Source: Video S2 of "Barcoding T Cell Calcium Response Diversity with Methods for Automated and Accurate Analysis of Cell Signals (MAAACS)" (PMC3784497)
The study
The authors load T cells with a fluorescent calcium indicator, film them by confocal microscopy on different stimulating surfaces, and develop software that detects each cell, follows it and measures its signal over time.

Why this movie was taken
It shows the raw input to the software, before filtering and tracking. An opening title card names the sample: 3A9 T cells (mouse CD4+ T cells specific for a hen egg lysozyme peptide, HEL; probably the hybridoma line) on COS-7 cells expressing the MHC class II molecule I-Ak with HEL peptide, serving as antigen-presenting cells. The indicator, probably BD PBX, brightens when intracellular calcium rises. The single panel is a 3D view of a cropped zone of Video S1: the base is the image plane, and height and arbitrary pseudo-colour appear to show fluorescence intensity. Recordings in the paper were generally one image every 7 s at 37°C, with a full field of 225 µm; no clock or scale bar is given for this crop.

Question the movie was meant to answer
What do position, shape and calcium signal of individual T cells look like over time in the unprocessed recording?

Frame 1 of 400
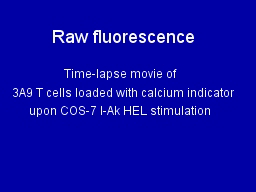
The system pairs two cell types. The 3A9 T cells carry a T-cell receptor that recognises a hen egg lysozyme (HEL) peptide held in I-Ak, and the COS-7 cells, fibroblast-like kidney cells, display that complex and so act as surrogate antigen-presenting cells. From other work, a T cell that touches such a surface engages its receptors, and Lck and ZAP-70 signal through LAT to activate PLCγ1. The IP3 this makes empties calcium from the endoplasmic reticulum. STIM1 senses the loss and opens Orai1 channels in the plasma membrane, so influx sustains the rise, which can be a plateau or a series of spikes and drives NFAT into the nucleus. T cells usually also stop crawling and spread on the presenting cell.

The indicator in the T-cell cytosol turns this into brightness, so each cell should appear as a peak whose height follows calcium, although dye loading, cell thickness and focus also affect raw intensity. The experiment asks when each cell responds, for how long, and whether its neighbours do the same.

The frame is only the title card naming this pairing and "raw fluorescence"; no cell is visible yet, so resting calcium, contact and motility cannot be judged.

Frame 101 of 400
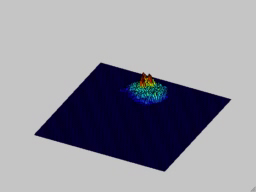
One dye-loaded T cell is now in view, apparently the only one in this crop. Its cytosol forms a broad, roughly round patch of moderate signal, with a much brighter twin peak concentrated toward one side. Calcium diffuses through a cell this small within seconds, so the steep peak is probably not a lasting calcium gradient. More likely the cell is thicker there, with a flatter spread margin around it, or the indicator has accumulated in organelles. A brief local calcium release, or a small second cell or fragment lying over the first, is also possible.

A faint, short extension leaves one edge, perhaps a thin membrane process of a cell probing or gripping the surface. The COS-7 cells are presumably beneath but carry no visible dye, so contact cannot be confirmed. With no earlier image of this cell, its brightness cannot yet be called resting or activated; a rise in the whole patch, rather than just the peak, would be the better sign of receptor signalling.

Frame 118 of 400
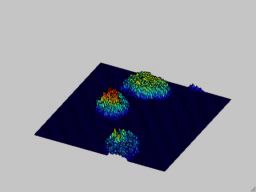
The first T cell has probably raised its calcium modestly across its whole cytosol and then partly come down. On the fixed scale of the companion full-field recording its mean signal climbs by roughly 40% over about 100 s, then eases by about 15%, while its footprint widens by about a quarter. A whole-cell rise on a spreading footprint fits some store release and Orai1 influx after receptor contact with a COS-7 cell; because spreading should dim the cell, thickening is an unlikely cause of the rise. The later dimming could be falling calcium or flattening.

Two more T cells appear away from the crop edges, so they have probably settled from the medium. One arrives with a twin peak, shifts to the crop edge and dims slightly, with no sign of a comparable rise. The other enlarges and brightens within about three frames, which may be descent into focus, a calcium rise, or both. Responses are therefore not synchronous.

The recurring peak makes an overlying cell or fragment less likely than thickness or organelle dye, and its off-centre look may partly reflect the tilted view.

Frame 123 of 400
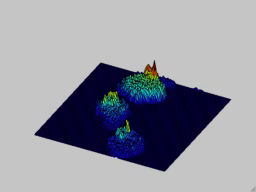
The first T cell keeps a roughly constant cytosolic calcium through most of this stretch, then starts to rise at its end. Its body stands at nearly the same height while a narrow twin peak emerges and sharpens; the body looks dimmer mainly because the colours rescale to that peak. On the fixed scale of the full-field recording its mean signal then jumps by about half within one 7 s frame, which fits the opening of store release. Bulk calcium cannot explain the earlier, sharply local gain, so dye-rich organelles coming into focus are a better guess, and narrow spikes in the third cell favour them over thickness.

The second cell also holds its signal: its body and peak hardly change on the fixed scale while it pushes a thin, weak margin toward the third cell, enlarging its footprint by about a quarter. That is spreading or probing without a calcium transient. The third cell moves back inside the crop edge at a steady signal, so it remains motile with no sign of a response. The first cell rises alone, so its trigger is not shared with its neighbours.

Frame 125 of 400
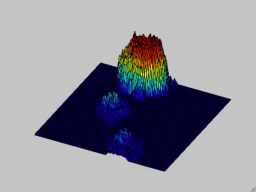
The first T cell undergoes an abrupt, cell-wide rise in cytosolic calcium, the clearest response so far. Within at most two frames (14 s) its whole body climbs roughly fourfold, engulfing the twin peak, while its footprint stays nearly the same or widens slightly. Rounding up should have narrowed that footprint, so thickening alone is unlikely. The speed and uniformity fit IP3-triggered store release spreading through the cytosol, with Orai1 influx probably joining in, presumably after receptors met HEL/I-Ak; the COS-7 contact remains unseen. In another murine T-cell line, calcium oscillated in 76% of cells conjugated to presenting cells but also in 30% of lone cells (PMC7084896), so a surge by itself does not prove contact. Whether this becomes a plateau or one spike is still open.

Neither neighbour responds. The second cell keeps almost the same signal height, and the third loses its narrow spike while touching the crop edge, so the trigger appears local to the first cell. Both look duller only because pseudo-colour rescales to each frame's brightest point while height does not.

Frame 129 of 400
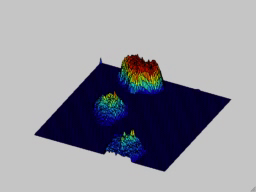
The first T cell is now bringing its cytosolic calcium down from the peak. Its signal falls slightly at first, then steadily, to roughly half its maximum, while its footprint stays similar or narrows a little. Flattening by spreading should have widened it, so falling calcium is the better reading, though focus drift or bleaching could add. As store release wanes, SERCA pumps are probably refilling the endoplasmic reticulum and plasma-membrane pumps exporting calcium faster than Orai1 admits it. The signal remains well above its level before the rise and has not levelled off, so a single spike and a decay towards a lower, Orai1-sustained plateau both remain possible. A dip now divides its top into two lobes, perhaps the dye-rich structures showing again as cytosolic signal recedes.

Neither neighbour shows a clear response: both keep about the same signal height, and their apparent brightening follows colour rescaling as the first cell dims. The first cell's response has not spread to them.

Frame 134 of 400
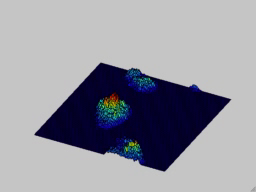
The first T cell's calcium response is ending, and its signal overshoots downward: it keeps falling without levelling off, from about half its maximum to a low mound, clearly below the second cell and, on the full-field recording's fixed scale, about 40% below its own level before the surge. Receptor signalling and Orai1 influx have probably waned, letting SERCA and plasma-membrane pumps clear calcium. That favours a transient spike over a sustained plateau, though a renewed rise is possible. The footprint also halves and narrows at a waist, so retraction or drift out of focus probably contributes.

As the signal drops, the dip becomes a groove between two broad lobes, one cut by the crop edge. This weakens my earlier idea of dye-rich structures: the "first cell" may be one constricted cell or two touching T cells, whose calcium would then have risen and fallen nearly together.

The second cell stays at similar height, broadening slightly; its hotter look is mostly rescaling. The third slides further over the crop edge and loses its spikes without a response. A small signal at the far edge is not a newcomer: it is the rim of a T cell that has sat just outside the crop.

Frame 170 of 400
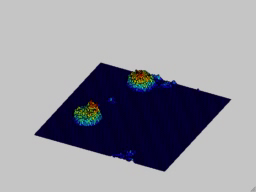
The second T cell is crawling rather than settling into a stable contact. It first stretches to about twice its length, then pulls in one end and becomes a compact, round cell displaced away from the first cell, leaving a small dye-bearing scrap behind. Actin-driven protrusion and myosin II contraction at the rear probably drive this cycle. Its twin peak ends up on the trailing side, which fits dye-rich organelles in a uropod, where endo-lysosomes gather in polarised T cells (PMC13503823). It shows no calcium surge.

The first cell fades until almost nothing shows for about 80 s, then a compact dome returns at its site within about three frames, halves, and rebounds about two and a half fold. Renewed calcium rises in a rounded-up cell could do this, but after so dim a gap a refocused or replacement cell is possible.

The third cell leaves the crop. The full-field recording then shows it surging abruptly just outside, while a bulge of it pushes back over the edge for about 50 s as a bright intruder; afterwards its signal falls to almost nothing. An isolated needle-like flash is too narrow for a cell, probably debris or detector noise.

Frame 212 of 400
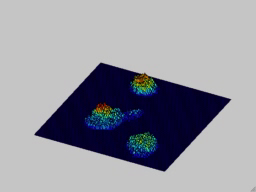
The second T cell reverses its crawl. It first moves further from the first cell, its twin peak trailing, then pushes a broad margin back into the gap, rounds up, and finally extends a lobe on a thin neck. The twin peak shifts away from the new front, supporting dye-rich organelles towards the rear. Rac-driven actin growth probably builds the new front. The "scrap" grows and shifts before the cell nears it, so it may be a still-tethered lobe rather than a torn piece.

The first T cell's signal falls and recovers twice, each swing about twofold, on a site that hardly moves, and its neighbour does not dip with it. Repeated store release and Orai1 influx could cause such calcium oscillations, but focus changes could too.

The third T cell probably returns: a very faint, flat, irregular cell comes in over the edge where the third left, rounds up, then brightens steadily across its body. This is far slower than the first cell's surge, fitting refocusing or thickening, perhaps with calcium recovering from its very low level after the surge outside the crop.

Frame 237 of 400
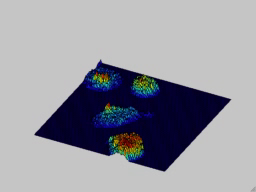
Two T cells now vary their signal strongly, each on its own schedule, which fits independent calcium oscillations. The first cell, beyond the second, drops to a low mound, rebounds about threefold within a few frames to a taller dome, then declines gradually on a steady footprint. The third cell, on the opposite side, sinks to a low mound, brightens across its body over several frames, falls back within about three, then surges far higher in one or two frames just as it reaches the crop edge, and is already dropping again. The full-field recording shows the whole cell surging, so the crop edge is not the cause. Repeated IP3-driven store release with Orai1 refilling could produce this. The second cell's body shows no matching swings, which argues against global focus or illumination changes.

The second cell advances into its lobe: the neck widens, its rear pulls in and the body becomes one elongated shape, leaving a thin process ahead. Its peak shrinks but stays rearward, fitting uropod organelles. Crawling without a surge suggests it lacks strong receptor signalling.

Another T cell enters at the crop corner, spread flat with central spikes.

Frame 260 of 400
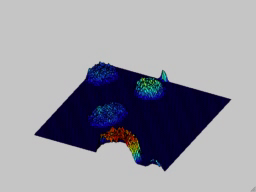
The third T cell surges twice more, supporting repeated calcium oscillation over one completed spike. Its signal drops quickly, then leaps within a frame or two to a tall surge near frame 246, falls to a low mound within about 30 s, lies low for about a minute, and leaps again to the tallest signal in the crop at the end. Renewed IP3-driven store release with Orai1 influx, alternating with SERCA and plasma-membrane pump clearance, would explain this. The crop edge cuts the cell, but the full-field recording shows the whole cell rising each time, so movement into view is not the cause. The other cells do not rise with it; their dull look is colour rescaling.

The second cell pulls in its thin leading process and becomes a compact oval without a surge, so that protrusion was exploratory and gained no lasting hold. Its rear peak is already low and fades slightly, while the corner cell loses its spikes as it shifts toward the corner, probably by reorientation or focus.

The first cell stays a rounded dome, dipping by about a third around frame 251 and recovering. A narrow peak behind it is a small, very bright body just outside the crop.

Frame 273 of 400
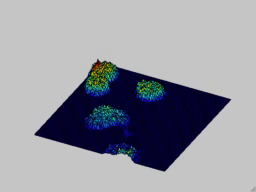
The third T cell's latest calcium surge is ending. Its signal holds for a frame or two, then falls steadily over about four frames (roughly 30 s) to a low mound, leaving narrow spikes. SERCA and plasma-membrane pumps are probably clearing calcium as Orai1 influx wanes, exposing dye-rich organelles again.

In the corner, a low lobe spreads from the spiky cell, then becomes a round dome within about two frames. The parent body and the lobe brighten together across an unbroken bridge, without a gap between them, so a single cell filling a protrusion, with one shared cytosol and a modest calcium rise, explains this better than a second T cell settling against it, though the latter cannot be excluded.

The second cell again extends a thin, blob-tipped process, this time toward the third cell, while its body broadens without surging, so it is still probing.

The first cell is not quite steady: its dome loses about 40% of its signal by frame 268 and then regains much of it on a footprint that hardly changes, a small calcium dip or a brief focus shift.

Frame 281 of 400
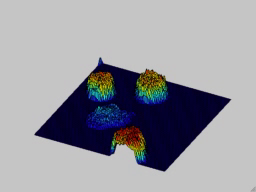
Three T cells raise their cytosolic calcium in quick succession. The corner cell peaks first: parent body and lobe brighten together, then within about two frames the lobe climbs to a tall column as the parent body empties into it and disappears, and the column loses roughly half its height within the next frame. The third cell has been creeping upward meanwhile and surges about a frame later, and the first cell jumps to more than twice its signal almost in step with it. The fast, whole-body rises fit IP3-driven store release with Orai1 influx.

The second cell shows no surge, which argues against a shared illumination change. The near-coincidence may be chance; a diffusible signal such as ATP is only a guess.

The joint brightening of both lobes before the surge supports one corner cell with a shared cytosol, which has pulled its mass forward into its new position and rounded up. Rounding alone would not produce so steep a rise, though it may add to it.

The second cell's blob-tipped process thins into specks and disappears, another probe without a lasting hold.

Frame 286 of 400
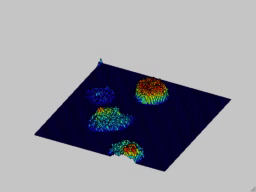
The corner and third T cells end their calcium surges almost together, while the first cell keeps its calcium raised. The corner cell holds, eases, then collapses within about two frames to a faint mound at the same site, so calcium clearance explains it better than shape change. It ends well below its level before the surge, so either that earlier level was already raised or clearance has overshot. In Jurkat T cells, plasma-membrane calcium pump activity rises about fourfold over tens of seconds once calcium goes up (PMC11234650), which could cause such an undershoot; dye loss or a lift out of focus is also possible. The third cell falls to about a third of its peak over five frames, leaving an off-centre peak that fits thickness or dye-rich organelles.

The first cell declines only slowly, by about a third, on an unchanged footprint and is now the tallest. Its response is therefore longer than its neighbours', probably sustained by Orai1 influx.

The second cell keeps its signal height; its hotter look is rescaling. A small peak re-emerges on the side facing the corner cell, without a surge.

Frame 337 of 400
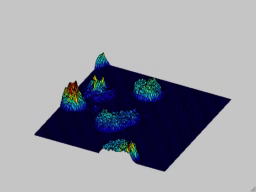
The first T cell surges again, then lets its calcium subside in steps. Its signal eases by a third, leaps about two and a half fold near frames 295–297 to a taller peak than before, decays within about a minute, rebounds partly near 312 and later settles at a shorter mound. The footprint shrinks only modestly, so repeated store release and Orai1 influx followed by pump clearance are the likelier cause. Elevated calcium here is a series of episodes, not one plateau.

The corner cell stays a faint mound for over a minute, then a bright peak appears at its outer end and the two form one cell. The full-field recording shows no cell approaching from beyond the crop edge, so this is probably its own dye-rich organelles returning to view rather than a newcomer. Its body rises by about half near frame 330, then drops back while narrow spikes persist. Two further cells enter at the edge and corner, too clipped to judge.

The second cell pushes a lobe away from its former peak and elongates without surging, consistent with renewed crawling. The third cell creeps upward slowly, with no new surge.

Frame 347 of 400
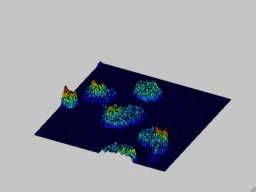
The first T cell raises its calcium briefly again: its dome roughly doubles within about three frames, holds for some 20 s and eases back, on the same site. This fits another small store-release and Orai1 episode, far weaker than its earlier surges.

The second T cell crawls slowly toward the first, by about 2–3 µm in 70 s, without stretching, so its front probably advances by actin growth as myosin II contracts the rear. A faint tag trails behind, then disappears beside or into the body, as a retracting uropod tether would. The rear becomes the hottest part again; rescaling contributes, but the regional contrast fits dye-rich uropod organelles and there is no whole-cell surge.

A new T cell appears inside the crop within one or two frames, too fast for crawling, so it probably settled from the medium. It already has off-centre spikes and a faint tail, perhaps an existing polarity; its calcium history is unknown.

The corner cell keeps its spikes and much the same signal, and the third shows no surge. The cells at the left edge and corner shrink at the boundaries, so their losses probably reflect departure.

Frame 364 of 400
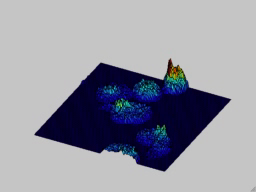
A highly fluorescent T cell joins the group beside the first cell, within a frame or two and already the tallest. The full-field recording shows nothing beyond that edge just before, so it has probably settled from the medium rather than crawled in. A broad raised body beneath its spikes fits high calcium, perhaps from Orai1 influx, but thickness or dye loading could contribute, and the start of any response was missed. The others' dulling is mainly rescaling; none surges.

The second cell keeps crawling the same way, a further 3–4 µm, dye-rich peak at its rear, supporting stable polarity. The corner cell shifts toward the first cell and extends a thin margin to it. Its spikes seem to vanish, but on a fixed scale its peak loses only a small part of its signal, so rescaling explains most of that change.

The settled cell's faint tail broadens into a flat lobe opposite its spikes. I therefore correct "tail": it was probably an actin-driven protrusion, now spreading. The left-edge cell departs.

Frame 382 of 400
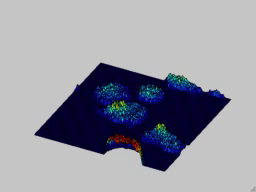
The third T cell surges again after a long quiet stretch. Its visible body brightens abruptly late on, and the full-field recording shows the whole cell rising about threefold within two to three frames on a steady outline, as strongly as its earlier surges. Store release followed by Orai1 influx explains this better than movement across the crop edge. The others look duller mainly through rescaling.

The edge T cell beside the first cell loses much of its visible height within four frames, then stays low along the crop boundary. In the full field its peak falls by only about a third and its mean by less, while its footprint grows by half and it slides outward. Spreading after landing and partial exit therefore explain most of the loss; a falling calcium signal may add a little.

The second cell stops advancing and its front draws back slightly, its peak still rearward, so its polarity outlasts its net movement. The settled cell extends its lobe to the crop edge, away from its peak, supporting directed protrusion. The corner cell withdraws its margin from the first cell, so that contact was brief. Another small signal enters near the far corner.

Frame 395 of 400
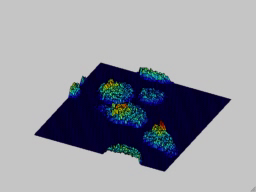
The third T cell ends its latest calcium surge abruptly: its visible body falls to a low rim within two frames, then stays low. In the full-field recording the whole cell dims by about two thirds while its outline hardly changes, so rapid calcium clearance by SERCA and plasma-membrane pumps is likelier than retraction. The other cells' hotter look is largely rescaling.

The first cell sinks gradually by nearly half at the same site, its dim rim shrinking a little, consistent with slowly falling calcium. Beside it, the corner cell regains an off-centre peak and later brightens modestly across its body; dye-rich organelles may be returning to focus, with cell thickening or a small calcium rise.

The settled cell withdraws its lobe from the crop edge while its peak persists, so polarity again outlasts protrusion. The second cell barely advances and shows no surge. The bright signal at the far corner is the rim of a stationary T cell just outside the crop, which surges in the full field for about half a minute and then subsides. The edge cell beside the first nearly leaves, then re-enters.

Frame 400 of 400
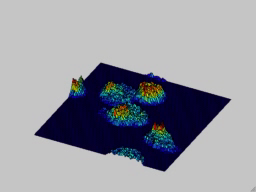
The first cell starts a new whole-body calcium rise as the recording ends. After its slow decline it stays low, then climbs about threefold over some 35 s from a faint mound to a tall dome, on a footprint that widens slightly rather than narrowing. Rounding up therefore explains little, and its neighbours do not rise with it, so renewed IP3-driven store release with Orai1 influx is the better reading. Its earlier subsidence was thus probably a pause between episodes, not the end of signalling.

The corner cell flattens and pushes a weak margin toward the first cell until their signals meet. The rise begins before that meeting, so this contact probably did not trigger it. Its body loses signal too, reversing its modest brightening, probably through spreading.

The edge cell beside the first drops to a sliver within one frame, most likely by leaving the crop. The second and settled cells keep off-centre peaks without surging, and the third stays low: responses remain asynchronous to the end.

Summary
3A9 receptors that recognise HEL/I-Ak on COS-7 cells are known to drive IP3-mediated store release, then Orai1 influx; pumps restore low calcium. The companion full-field recording carries a clock (7 s per frame, 35 min in all) and lets most cells in this crop, about 40 µm across, be followed. The first cell, at the far edge, rose roughly fourfold at 123–125 on a steady footprint, then fell below its starting level by 134. After a dim gap, a dome at its site (probably the same cell) varied repeatedly, with clear peaks near 222, 281 and 297 and a new rise at 395–400. The third cell, at the near edge, surged just outside the crop near 160, probably returned, and surged near 236, 246, 260, 281 and 381. A corner cell surged once, at 279–280. Meanwhile the second, central cell crawled, probed and reversed without a clear surge.

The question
Largely yes, cell by cell, but not from this crop alone. The raw recording shows T cells that vary independently: rounded or elongated, crawling or staying put, with brief surges (third and corner cells), irregular repeated episodes (first cell) or no clear response (second cell throughout). Position and outline are readable for whole cells. Calcium is clear where the whole body changes fast on a steady footprint, as at 123–125, 281 and 395–400. Elsewhere thickness, focus and dye loading confuse it, colour rescaling imitates fades, and the crop edge hides whole-cell surges or imitates losses. Touching cells (129, 337, 400) and the dim gaps at 137–149 and 168–186 leave some identities probable only. COS-7 contacts are invisible. Without an antigen-free control HEL cannot be shown to be the trigger: in another T-cell line 30% of lone cells also oscillated (PMC7084896).

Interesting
1. The second cell crawls with a bright peak usually at its rear (most clearly 347–400), even when it stops advancing, and repeatedly extends and withdraws thin processes without surging (237–281). Dye-rich organelles in a uropod could mark a lasting polarity; endo-lysosomes gather there in polarised T cells (PMC13503823). I am moderately sure of the pattern, less of the cause. Co-image lysosomal, mitochondrial or ER dyes with a ratiometric indicator, and label COS-7 membranes and I-Ak to see whether it meets antigen.

2. After strong surges the first (134–149), third (168–186) and corner (285–297) cells dropped well below their earlier signal for more than a minute. Enhanced pumping, known to develop over tens of seconds in Jurkat cells (PMC11234650), could do this; so could dye loss or lifting out of focus. The drop is clear, the cause a guess. A ratiometric dye with z-stacks and pump inhibitors would tell.

3. Three separated cells rose within a few frames of each other near 280, though they fell at different rates and the second cell showed no surge. Chance is likely; a diffusible signal such as ATP is possible. Confidence is low. Test for excess synchrony against time-shuffled tracks in the full field, then add apyrase or P2X blockers.

